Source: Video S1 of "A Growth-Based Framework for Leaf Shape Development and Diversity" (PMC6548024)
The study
The authors combine live imaging, genetics and computer modelling to ask how cell growth, its direction and differentiation produce different leaf shapes in two related plants, Arabidopsis thaliana (simple leaves) and Cardamine hirsuta (leaves with leaflets).

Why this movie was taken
It is part of the basic description of wild-type leaf growth. Left: A. thaliana Col-0; right: C. hirsuta Ox, both untreated. Rosette leaves (about the eighth) were followed from primordium emergence; at least half of the abaxial (lower) epidermis was imaged by confocal microscopy every 24 h, with cell outlines from a membrane YFP or propidium iodide. Colour is computed, not a live reporter: area extension, 0% (blue) to 300% (red), normally per 1-day interval, averaged over each cell and its neighbours. Frames between daily images are morphed by software, and the earliest C. hirsuta days may come from another sample. Each panel has its own clock, from 0.0 h to 144.0 h (left) and 168.0 h (right); how zero relates to leaf initiation is not stated. Scale bar 250 µm. A title card opens the movie.

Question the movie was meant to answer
How is area growth distributed over the leaf surface through time in each species, and what is shared or different?

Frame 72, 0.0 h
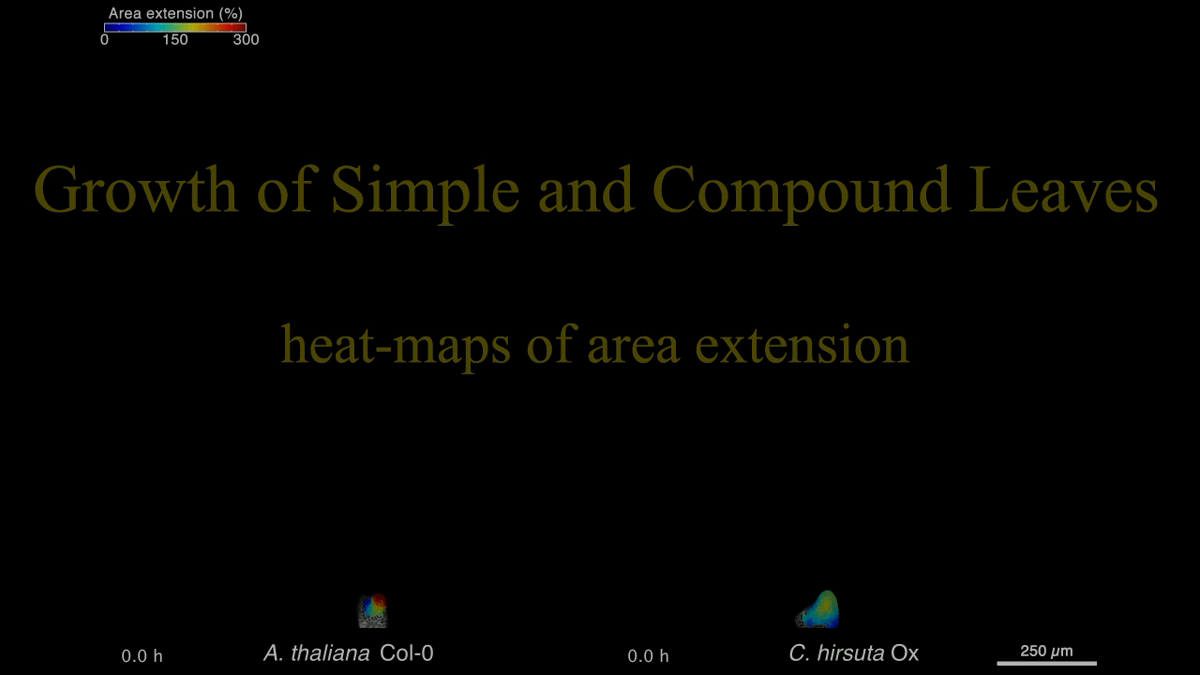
Both species begin as young leaf primordia, pegs of mostly undifferentiated cells that have only just emerged from the flank of the shoot meristem. In the abaxial epidermis, turgor stretches walls that yield and are rebuilt, while division keeps cells small. Because neighbours share walls and cannot slide, leaf shape must come from local differences in the rate, direction and duration of growth. In other work, growth typically slows from the tip toward the base as cells differentiate, auxin maxima at the margin promote outgrowths, and in C. hirsuta the homeobox genes STM and RCO help form separate leaflets. The movie maps none of these regulators; it asks where area is gained each day in a simple and a compound leaf.

At this point neither primordium shows a blade, serrations or leaflets; each imaged patch, including some flanking tissue, is only about 75–110 µm across. The A. thaliana leaf is a small dome growing near the top of the scale, while the cells in the notch beside it grow near the bottom. Those slow cells are probably the boundary or meristem flank next to the young leaf, although with so few cells on a curved surface, incomplete coverage may sharpen the contrast. The C. hirsuta primordium grows more evenly, roughly 100–200% over most of its distal part and less toward its base. The clocks do not establish that the two leaves are at equivalent stages.

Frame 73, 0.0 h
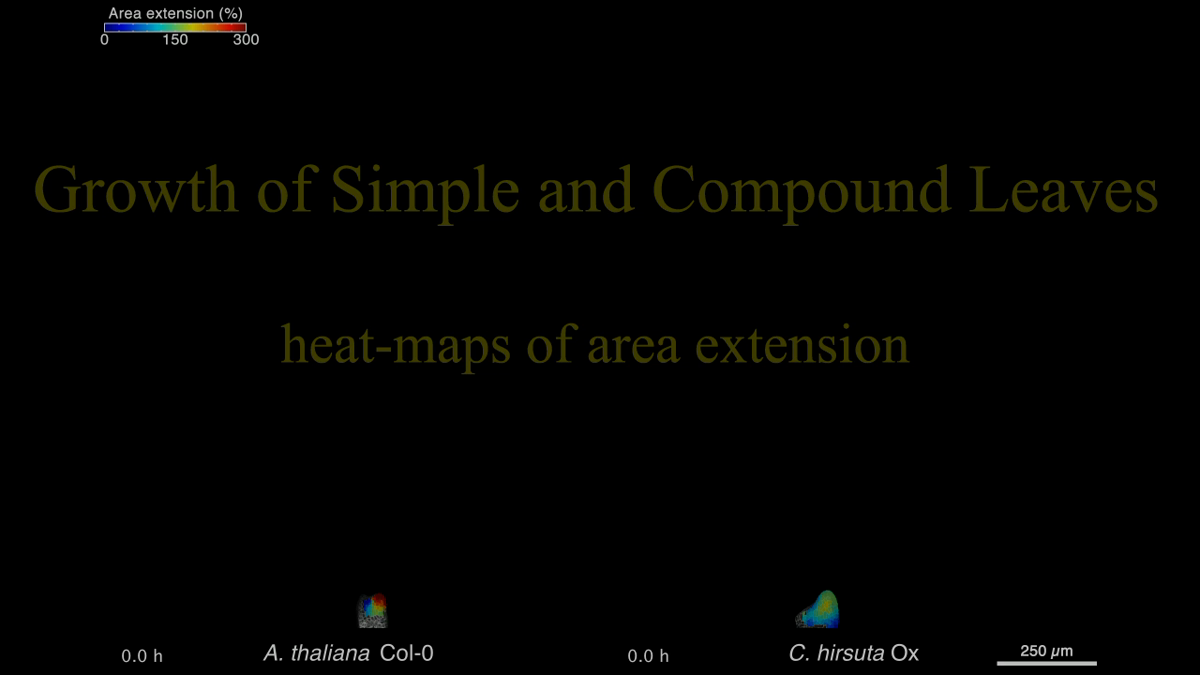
Neither primordium has grown over this interval: both clocks still read 0.0 h, and only the title is fading. The A. thaliana and C. hirsuta primordia keep the same size, outline and growth pattern, so this is the same starting state rather than a pause in growth, and it says nothing new about how either leaf expands. The biological comparison begins once the clocks advance. If the slow A. thaliana cells are boundary or meristem-flank tissue, they should stay behind at the leaf's foot while the fast dome grows out.

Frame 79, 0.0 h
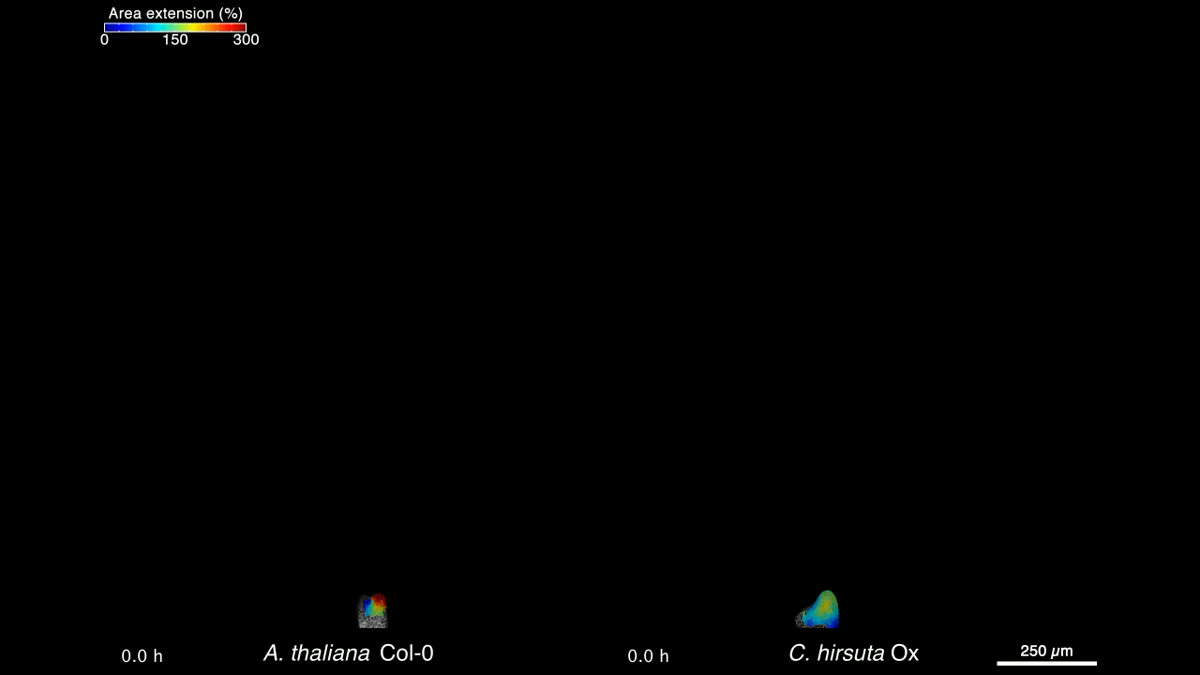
Neither leaf has changed: the A. thaliana and C. hirsuta primordia keep the same outline and growth pattern while both clocks stay at 0.0 h, so no developmental time has passed and this still says nothing about growth stopping.

The mapped rates do show how demanding this starting state is. An extension of 300% means a patch of epidermis reaches four times its area in a day, or two doublings, as in the fastest part of the A. thaliana tip. The 100–200% across most of the distal C. hirsuta primordium means a doubling to tripling. If cells there are to stay small, as is typical of young primordia, they would need roughly one to two rounds of division per day, with new wall made at a matching pace. That is an inference, because the map measures area gain and not division.

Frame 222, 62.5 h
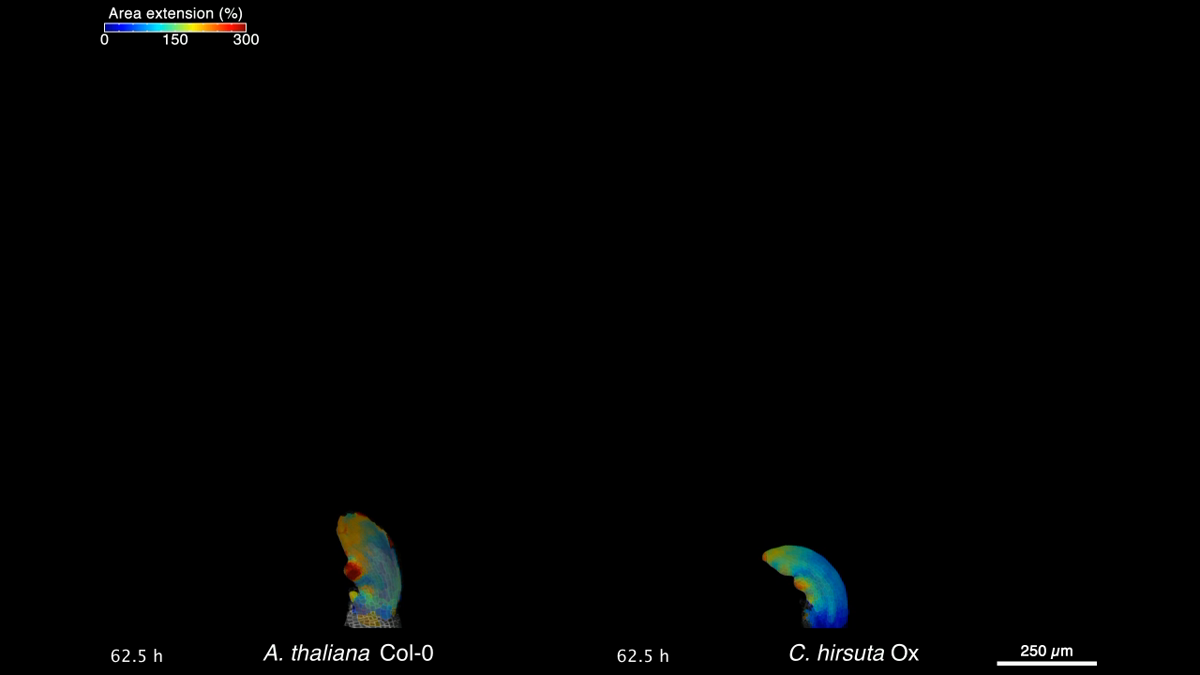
The fast dome of the A. thaliana primordium has grown out into a leaf about 290 µm tall, while the slow tissue beside it stayed low at its foot. This supports reading the early contrast as leaf tissue against slow boundary or meristem-flank tissue.

Until about 50 h nearly the whole young A. thaliana blade extends at 200–300% per day. By 62.5 h much of it has fallen to about 100–150%, although the distal part on one side remains faster; this frame blends two daily maps, so the drop could have begun at any point in the day. A small marginal bump keeps growing near the top of the scale, probably the first serration, where auxin-driven outgrowth would be expected from other work.

The C. hirsuta leaf grows more slowly, elongating into a strongly curved hook. Its tip extends at about 150–200% and its base stays below about 60%. A faster patch, present on the concave margin since about 24 h, now bulges at about 215% and is probably an incipient leaflet; a fainter swelling rises between it and the tip. Neither species yet shows the tip-first slowing expected later.

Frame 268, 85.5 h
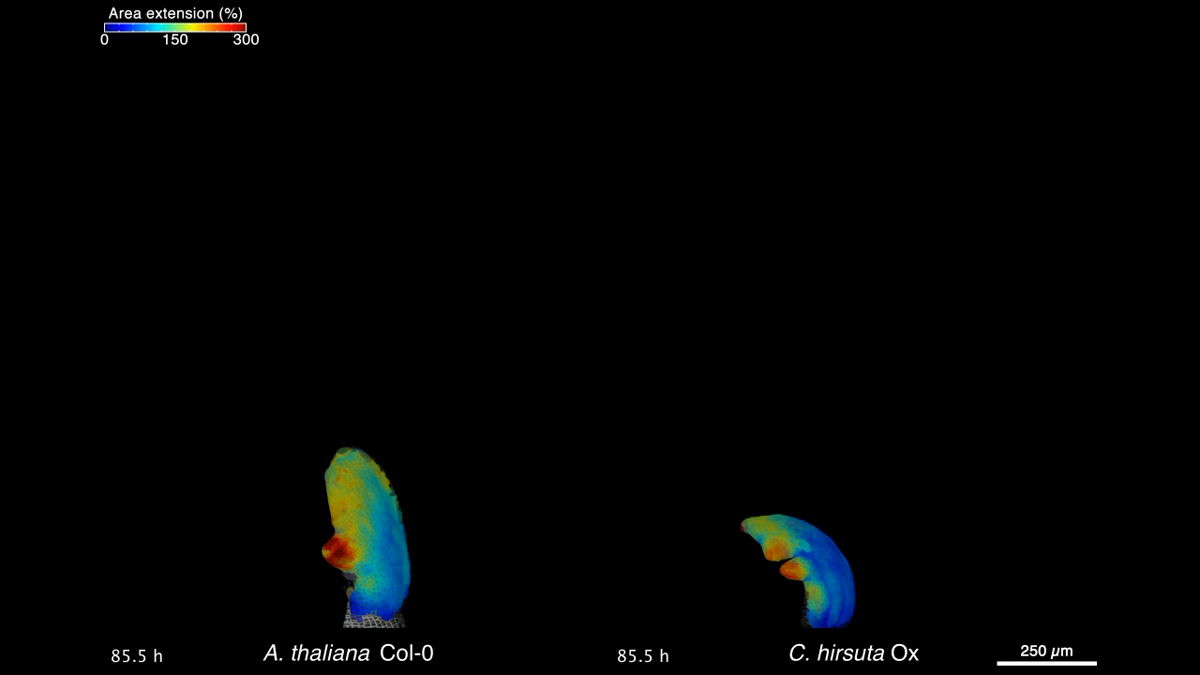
Both leaves now concentrate growth along the margin while the tissue around the future midvein slows, so local outgrowths gain area faster than the axis that carries them. The *A. thaliana* leaf lengthens from about 290 to 450 µm. Its marginal bump stays near 250–300% per day and sharpens into a tooth, supporting the serration reading. The adjoining blade grows at about 150–200%, but the opposite flank, probably including the midrib region, grows at about 75–100%, and the base is slower still.

*C. hirsuta* now has two clear outgrowths on its concave margin, both at about 200–250% and separated by a deepening cleft. The lower is probably a lateral leaflet; the upper could be another leaflet or a lobe of the terminal one. Below them a third, still flat patch of margin reaches about 130–160%. The convex side, probably the future rachis, falls below about 75%. From other work, auxin maxima probably promote these outgrowths, while CUC2 retards growth at the sinuses (PMC4949643) and RCO restrains it between leaflets (PMC12745806).

The *A. thaliana* tip has eased slightly, but the base remains slowest, so no clear tip-to-base slowing has emerged.

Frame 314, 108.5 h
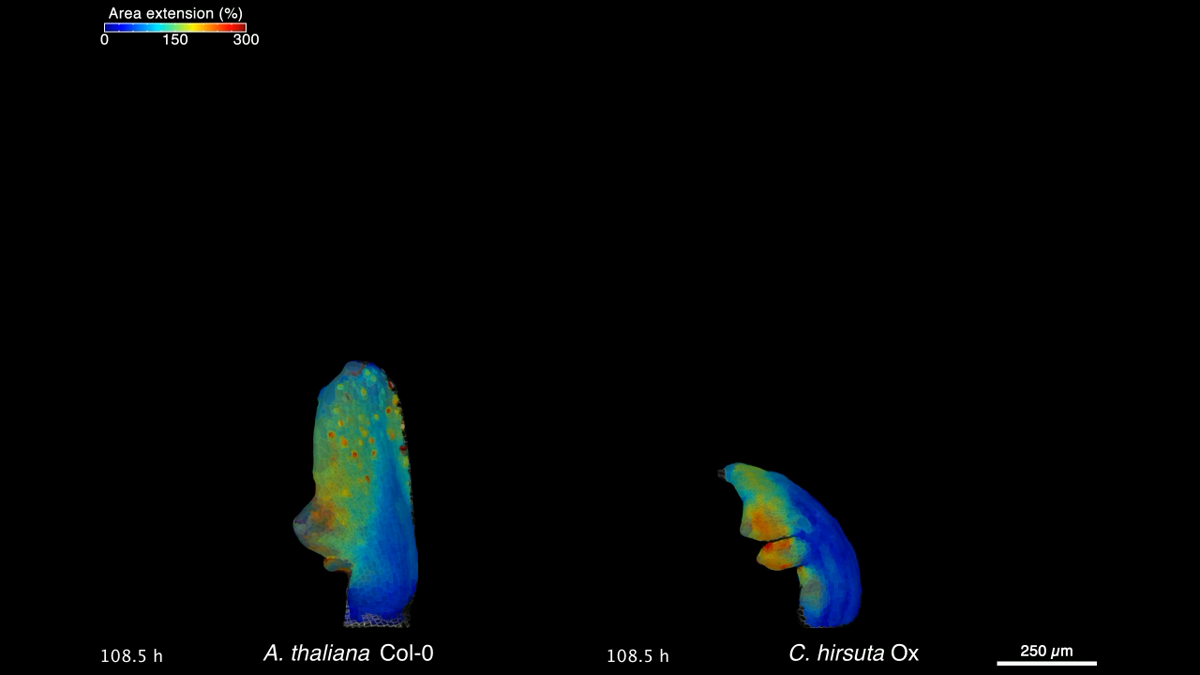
The *A. thaliana* blade is now differentiating from its tip, so fast growth retreats toward the lower lamina; this is the first clear tip-to-base slowing. The leaf lengthens from about 450 to 670 µm while the distal lamina drops to roughly 100–145% per day and the lamina around the tooth keeps about 140–205%. The midrib region and base stay below about 100%, probably because they belong to a separate, early-slowing midrib–petiole domain. Isolated spots at 200–250% stand out as the distal tissue slows, probably stomatal-lineage cells still expanding among slower neighbours, though young trichomes are possible. The first tooth itself eases, most at its point, while a smaller outgrowth appears below it, probably the next serration.

*C. hirsuta* shows no such spots. Its lateral outgrowth holds about 200–255% and enlarges behind a narrow cleft, supporting a leaflet; the upper one eases to about 165–215%, most at its point, and broadens into the terminal tissue, favouring a lobe. The convex side of the rachis falls below about 60%, but the margin below the lateral leaflet does not: its patch peaks near 180% around 96 h, then fades as faster growth narrows to a small area beside the leaflet, perhaps where the next outgrowth is being set. The hook straightens slightly.

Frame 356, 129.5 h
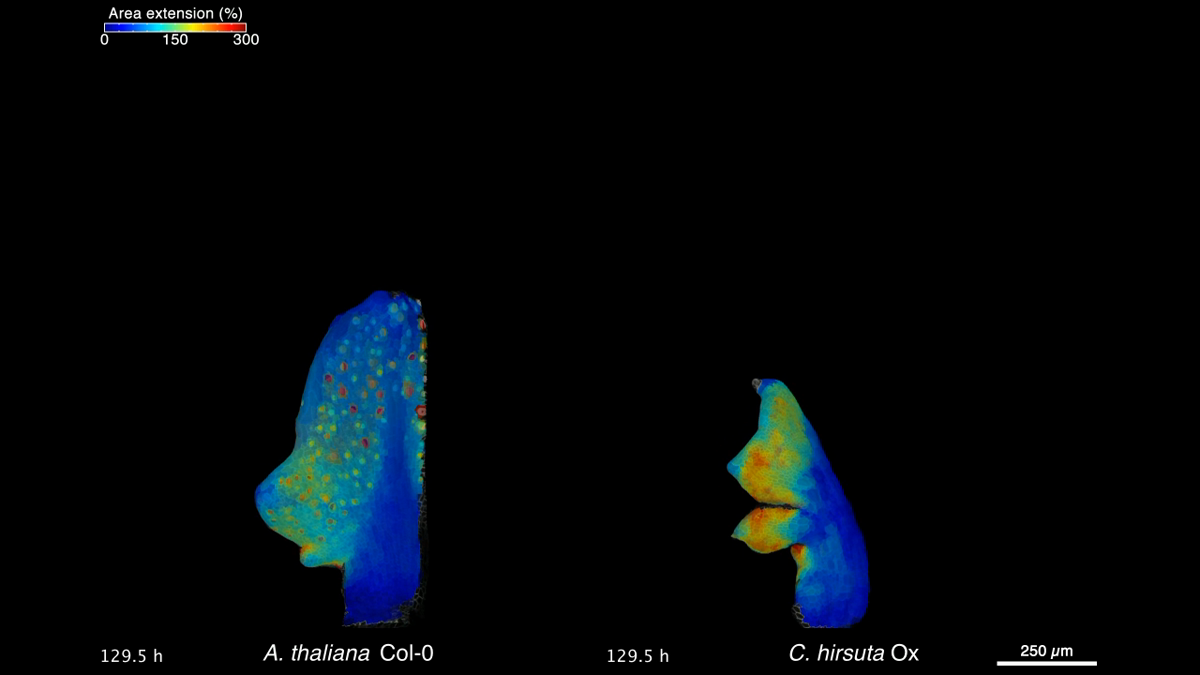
The *A. thaliana* blade continues to differentiate toward its base. Ordinary epidermis in the distal lamina slows to about 60–90% per day, and the extreme tip and lower midrib region fall to about 40–50%, while the leaf still lengthens by roughly a quarter. The spots multiply to about fifty and reach the tissue around the first tooth late in the interval. Their number, spacing and tip-to-base spread favour stomatal-lineage cells over trichomes, with spots nearest the tip already easing. The first tooth's point falls below about 90%, whereas the younger tooth keeps 200–250% at its margin, so each serration probably matures in turn.

*C. hirsuta* remains less differentiated: the terminal and lateral leaflets broaden at about 150–225%, without spots or a blade-wide tip-first decline, although their points slow. The rachis stays at about 35–75%, slowest along its convex side, and a new outgrowth on its margin below the lateral leaflet, near 250%, is probably the next leaflet. The hook largely straightens, consistent with faster growth on its concave side, though flattening for imaging could contribute.

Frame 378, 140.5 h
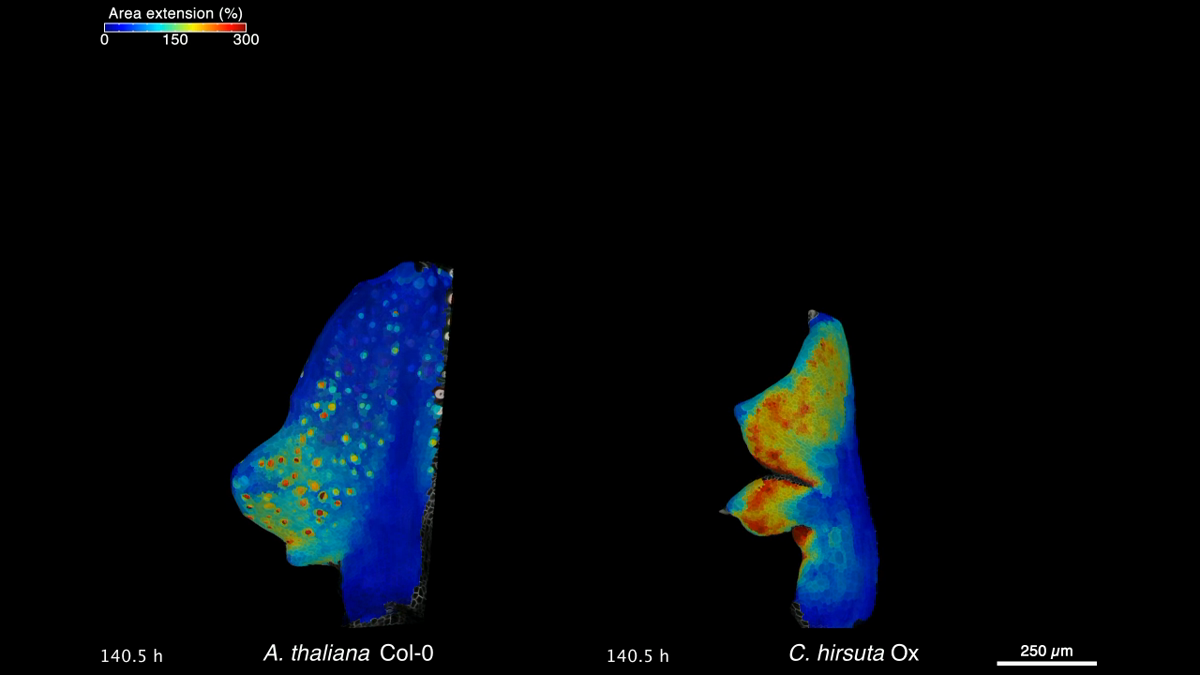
The two leaves now diverge: the *A. thaliana* blade is slowing as it differentiates, while *C. hirsuta* leaflets speed up. The distal *A. thaliana* lamina falls from about 60–90% to mostly 40–55% per day, now little faster than the midrib. Remaining growth sits around the first tooth, at about 100–165%, and even the younger tooth eases below about 175%. The spots ease distally but strengthen around the tooth, supporting a tip-to-base wave of stomatal-lineage expansion, probably young guard cells growing after their neighbours slow. The leaf lengthens only about 9%.

*C. hirsuta* lengthens about 28%. Its terminal and lateral leaflets reach about 160–245%, still without clearly isolated spots, and the youngest outgrowth approaches 300%. Leaflet points remain slow, so broadening comes from tissue behind them, probably still proliferating. Patches of rachis below the lateral leaflet rise to about 75–110%. The slowest tissue runs as one band from the leaf base along the side without outgrowths to the terminal tip; since only half of each leaf need be mapped, this is probably the rachis midline and terminal midrib rather than a second margin. Morphing between daily images hides exactly when these changes began.

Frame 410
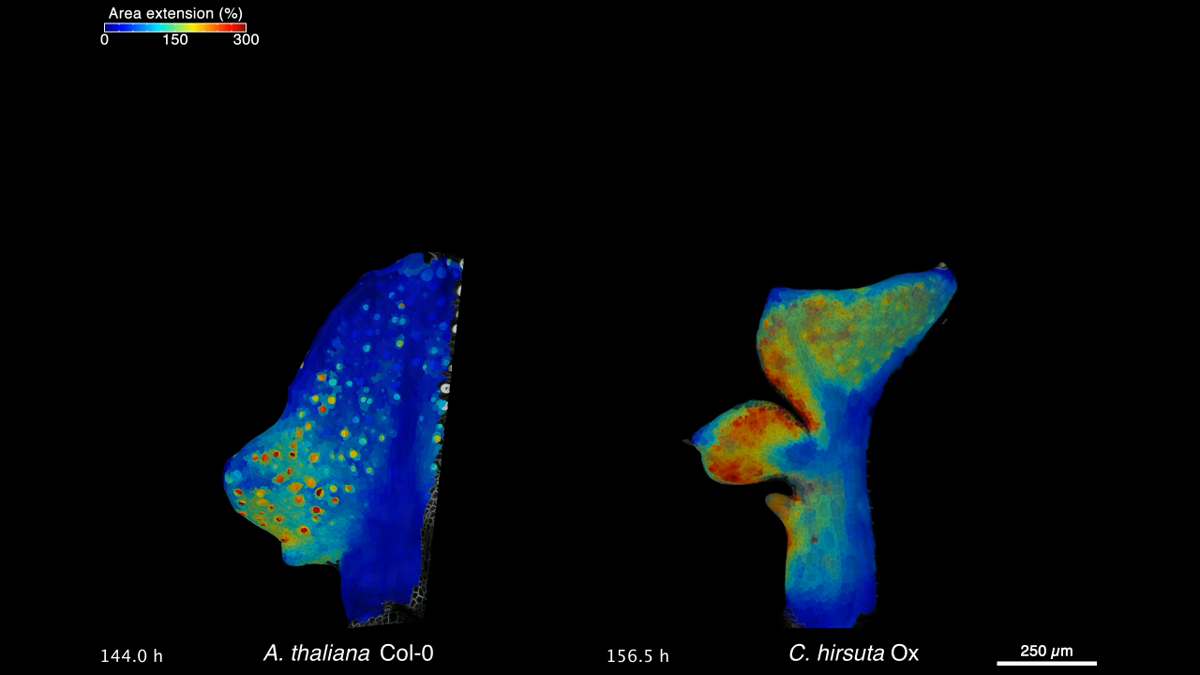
The *C. hirsuta* terminal leaflet now begins the slowing that *A. thaliana* showed earlier: by 156.5 h most of its lamina eases from about 155–220% to 140–175% per day. Fast growth of 210–250% persists at its basal margin beside the cleft, suggesting base-ward maturation. A fine mottling appears in the slowing lamina, perhaps early stomatal-lineage differences, but much weaker than the *A. thaliana* spots.

The lateral leaflet keeps enlarging at about 200–245% behind a slow point, while its attachment stays below about 75%. This contrast probably shapes a blade on a narrow petiolule. The youngest outgrowth extends into a finger and eases toward 200%. The adjoining rachis rises to about 100–150%, while its probable midline stays at about 45–75%. The terminal leaflet now leans away from the leaflet-bearing margin. Because the other half of the leaf is not mapped, faster growth on this margin cannot be taken as the cause; the leaf's curling, or how it lies after remounting, could also produce the lean.

*A. thaliana* stops at 144.0 h because its series ends, not because growth arrests.

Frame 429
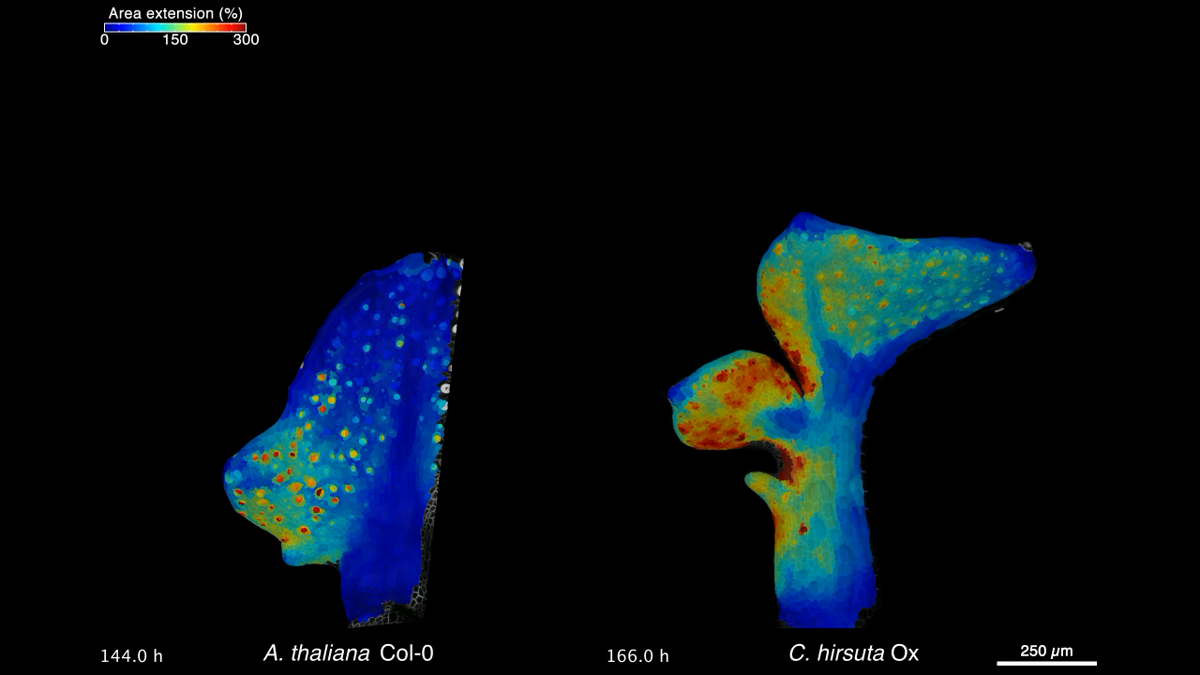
The *C. hirsuta* terminal leaflet now differentiates from its tip, as the *A. thaliana* blade did. Ordinary epidermis in its distal lamina slows to about 90–130% per day, while the basal margin beside the cleft stays near 210–280%. The earlier mottling resolves into dozens of spaced spots at about 150–220%, strengthening the stomatal-lineage reading: those cells probably keep expanding as neighbours slow. The leaflet nonetheless widens about 40% because moderate rates act across a large lamina. A slower strip, probably over a vein, runs to a slow point at its upper margin.

The lateral leaflet lags, holding about 180–280% with hints of spots, so each leaflet apparently follows its own maturation schedule. The youngest outgrowth's tip eases toward 130–180%, while the rachis margin between it and the lateral leaflet rises to about 250–300%. That growth probably helps space the leaflets apart, although a curved margin is harder to measure. The probable rachis midline and terminal midrib grow at about 40–90%, and the terminal leaflet leans further from the leaflet-bearing margin.

